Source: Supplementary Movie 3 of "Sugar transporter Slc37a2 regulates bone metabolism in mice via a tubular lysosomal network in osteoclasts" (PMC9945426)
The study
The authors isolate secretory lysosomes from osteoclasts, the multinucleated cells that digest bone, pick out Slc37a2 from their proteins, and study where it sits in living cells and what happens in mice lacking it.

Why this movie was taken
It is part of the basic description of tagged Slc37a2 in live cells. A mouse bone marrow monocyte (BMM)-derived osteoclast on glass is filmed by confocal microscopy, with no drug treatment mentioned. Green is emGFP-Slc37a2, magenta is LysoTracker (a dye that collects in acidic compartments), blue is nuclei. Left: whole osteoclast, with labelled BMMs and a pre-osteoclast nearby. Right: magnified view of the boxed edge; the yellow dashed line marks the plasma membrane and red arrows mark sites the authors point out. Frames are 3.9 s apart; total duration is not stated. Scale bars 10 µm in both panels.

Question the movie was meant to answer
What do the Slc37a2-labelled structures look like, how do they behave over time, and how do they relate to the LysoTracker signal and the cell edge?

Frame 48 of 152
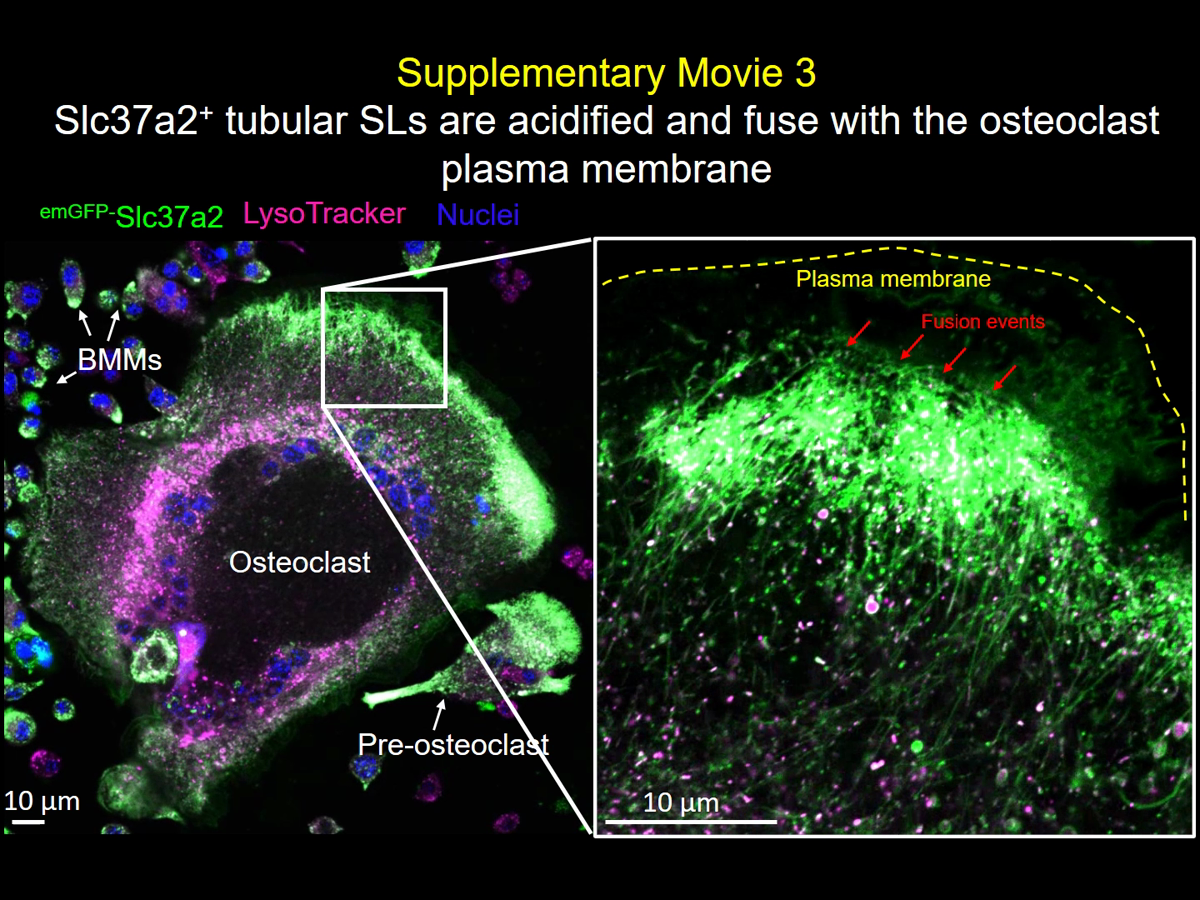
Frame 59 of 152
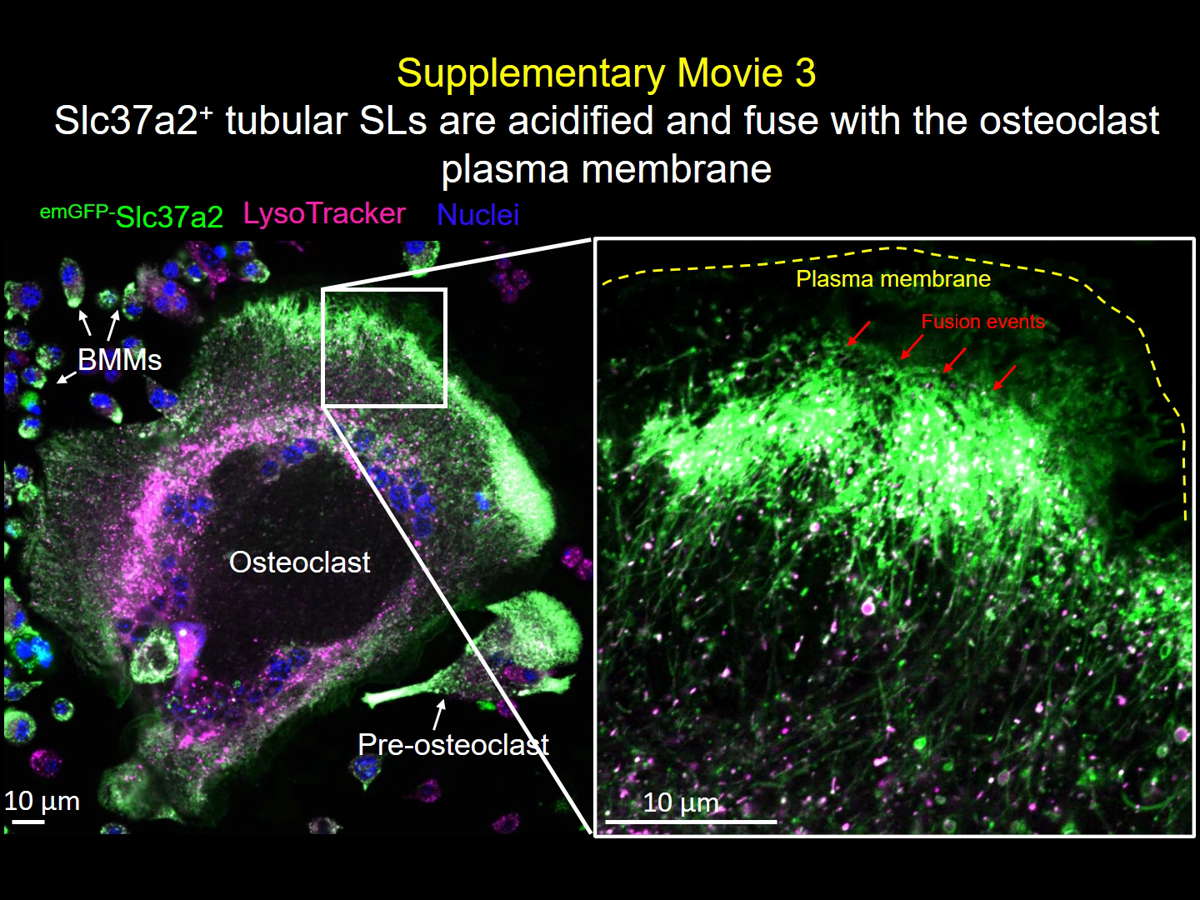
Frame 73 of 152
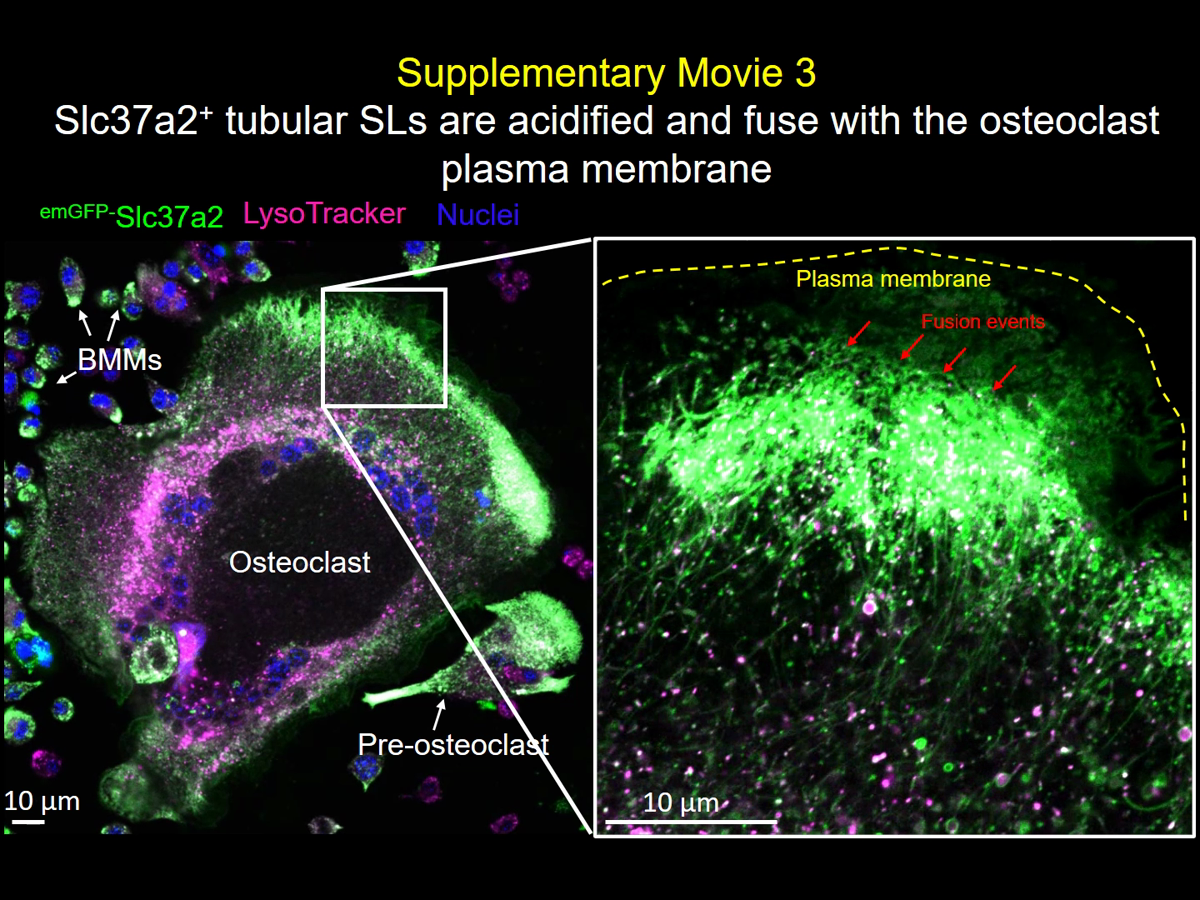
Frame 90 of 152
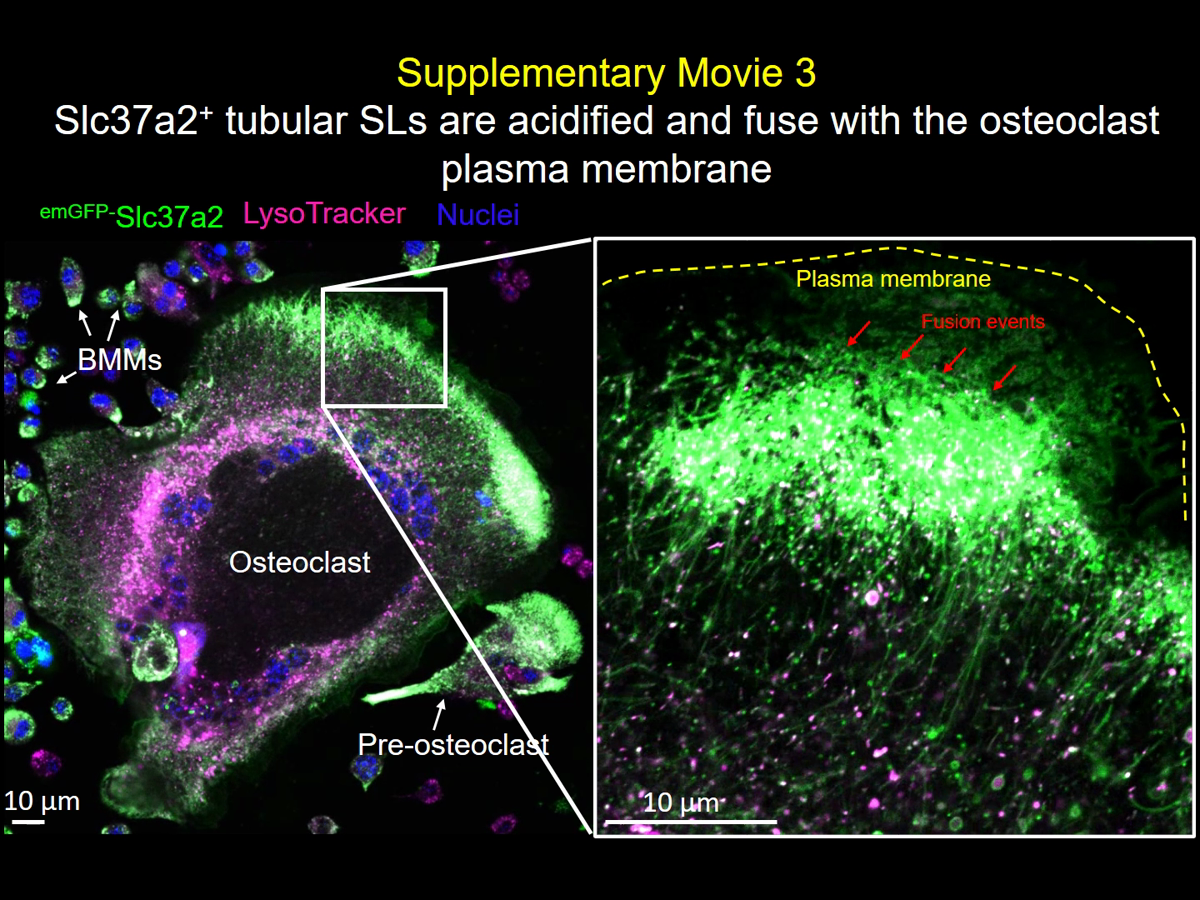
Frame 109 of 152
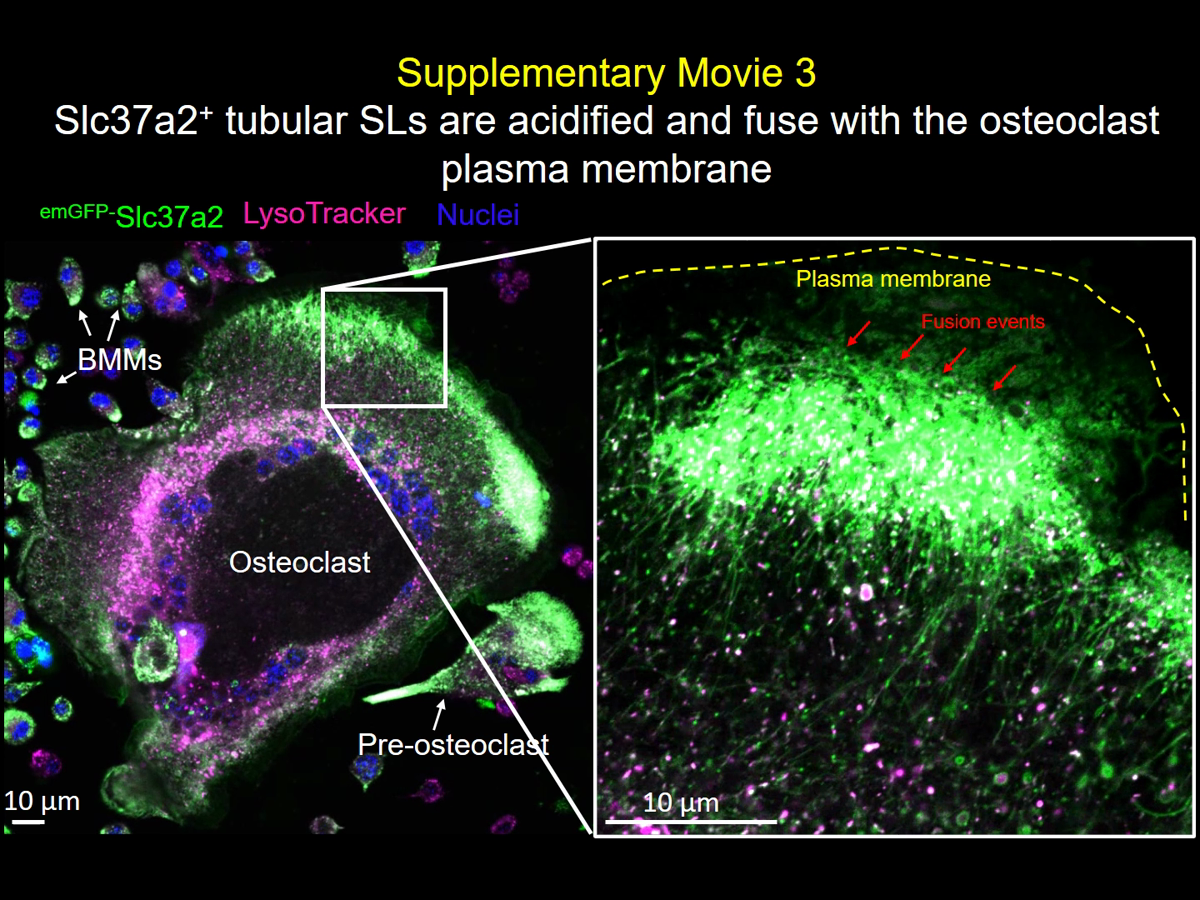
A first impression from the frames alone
A transient, finely meshed Slc37a2 sheet spreads over the margin after the early tip contacts and later fades. Seen: diffuse meshed signal covers the formerly dark zone, peaks around frames 82 to 90 and dims while the band behind stays full. Inference: this could be one wave of Slc37a2 delivery to surface membrane followed by retrieval. If so, fusion might appear as a collective slow rise in the sheet instead of a flash at one tip. A surface fold settling into the plane and then leaving it would look the same, and the nearly simultaneous brightening along the margin favours that rival.

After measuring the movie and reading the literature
Osteoclast edge fills in, probably by settling down
In one filmed bone-digesting cell, a dark pocket at the edge fills with faintly labelled, textured membrane over about a minute and then partly dims, more likely because the thin edge moves into the imaged plane than because lysosomes release a wave of protein onto it, although the deciding test was not filmed.

The test that would decide the cause, a ratio of Slc37a2 to a membrane marker, cannot be run: no such marker, z-stack or TIRF was filmed here. What follows is one event in one cell, with one imperfect parallel.

The sheet is real. Beyond the arrowed sites a dark pocket of about 32 µm2 fills with faint textured green and later partly dims. The magnified panel has 54 distinct time points, about 207 s; frames 150-152 loop back. The margin leaves baseline near frames 33-39, peaks near frames 84-87, and has lost about 62% of its rise by frame 149. Steady interior signal argues against bleaching and whole-field defocus, although interior sharpness fell about 12%. The dimming is patchy. That the band 'stays full' cannot be judged, because it is saturated.

Brightened frames show the pocket edged by thin labelled contours from the first frame, and otherwise as black as outside the cell. A flat neighbouring rim already has the brightness one filled patch will reach. So label sat on surface-like membrane before the spread. The pocket closes from several sides, without the outward order expected of spreading from tips. Its mesh persists and drifts inward at roughly 0.2-0.3 µm/min, more like folds than freely diffusing protein. Late on, line-edged gaps open at the right. I infer, and have not shown, that a thin lamella settles into the imaged plane and partly lifts.

Movie 4, a different cell on bone, gives partial support. Its lamella brightens as its rim dims. The tubule reaches the arrowed rim at u11; in a measure that limits tubule signal the fill has by then gone from 7 to about 22, against a peak of 31. More than half therefore precedes that contact, but filling continues after it, and no sharp contour bounds the zone. Movies 1 and 2 were inconclusive controls.

Results against my reading: total green rises 3.5-fold in Movie 3 and 1.6-fold in Movie 4, and patches beyond arrows 3-4 become brighter than the rim. Axial entry, double membranes or glow could explain these; so could insertion. I therefore put geometry at about 70%.

The paper cites this movie for tubule contact, not for the sheet; reviewers questioned fusion generally. In wild-type fibroblasts, lysosomal membrane protein delivered by exocytosis stays in puncta, so a broad sheet is not the default outcome there. The value is mainly a caution: green gain at this margin should not, by itself, be read as exocytosis.

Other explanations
Wave of Slc37a2 delivery then retrieval (about 12%). For: rise follows early tip contacts, total green rises, brightest just beyond arrows 3-4, local fade without bleaching. Against: no outward order, labelled contours and rim beforehand, an initially empty pocket, and more than half of the Movie 4 fill before the arrowed contact. Earlier unseen fusions elsewhere are not excluded; retrieval was not measured.
Mixed settling plus local insertion (about 12%). For: the 3.5-fold gain and the bright patches. Against: two stacked membranes, ruffles or glow from the saturated band would do the same; no test here separates them.
Lateral diffusion from a few tips (about 3%). Against: half-rise unordered with distance, texture correlated over tens of seconds. A diffusion time near a minute over 5 µm would not itself be impossible.
Focus drift, bleaching or compression (about 3%). Against: stable interior and outside background; sharpness did fall about 12%, so a small focus change is possible. The splice affects only frames 150-152.

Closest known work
PMC9945426 (opened, source): same cells and movie; tubule contact and fusion, not the sheet. Nearest for the delivery reading: PMC439782 (opened passages): TIRF of lysosomal exocytosis in fibroblasts; CD63-GFP delivered by fusion stays in puncta in wild type and spreads freely in Syt VII knockouts. Different cell, ionophore trigger, single events, no collective sheet. PMC2941467 (opened passages): folded and flatter zones on the undersurface of fixed osteoclasts on vitronectin-coated surfaces; no time course. PMC2925818 (opened passages): SNARE-dependent lamellipodium extension and ruffling; no lysosomal transporter. PMC5525284 and PMC12111861 (abstract openings only): cargo diffusion model; actin waves and ventral membrane domains in phagocytes. Nine searches returned no such sheet in osteoclasts. Left as new: only the description of labelled pocket closure in this movie, and the caution that margin green gain is ambiguous for exocytosis. Edge settling and ruffling are ordinary cell behaviour (established knowledge).

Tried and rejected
My earlier statement that the Movie 4 fill was essentially complete before contact, set at u15-20: withdrawn. Contact is at u11, when the low-percentile fill is about two thirds of its peak. Left panel as an independent record: its frames do not correlate with the right (-0.07 to 0.04) and it jumps at u41-42. LysoTracker release in the sheet: blue of the magenta rises 0.8 -> 4.7 against green 31, not separable from crosstalk or compression. Flash at arrow tips: no single-frame spike stands out at tips 2-4; tip 1 climbs over 3-4 points at u8-11; brief fusion is not excluded at 3.9 s beside a saturated band. Conservation of total green: failed (3.5-fold and 1.6-fold gains), against pure in-plane redistribution. Control search in Movies 1 and 2: inconclusive. Scripts in checks failed and were rerun.

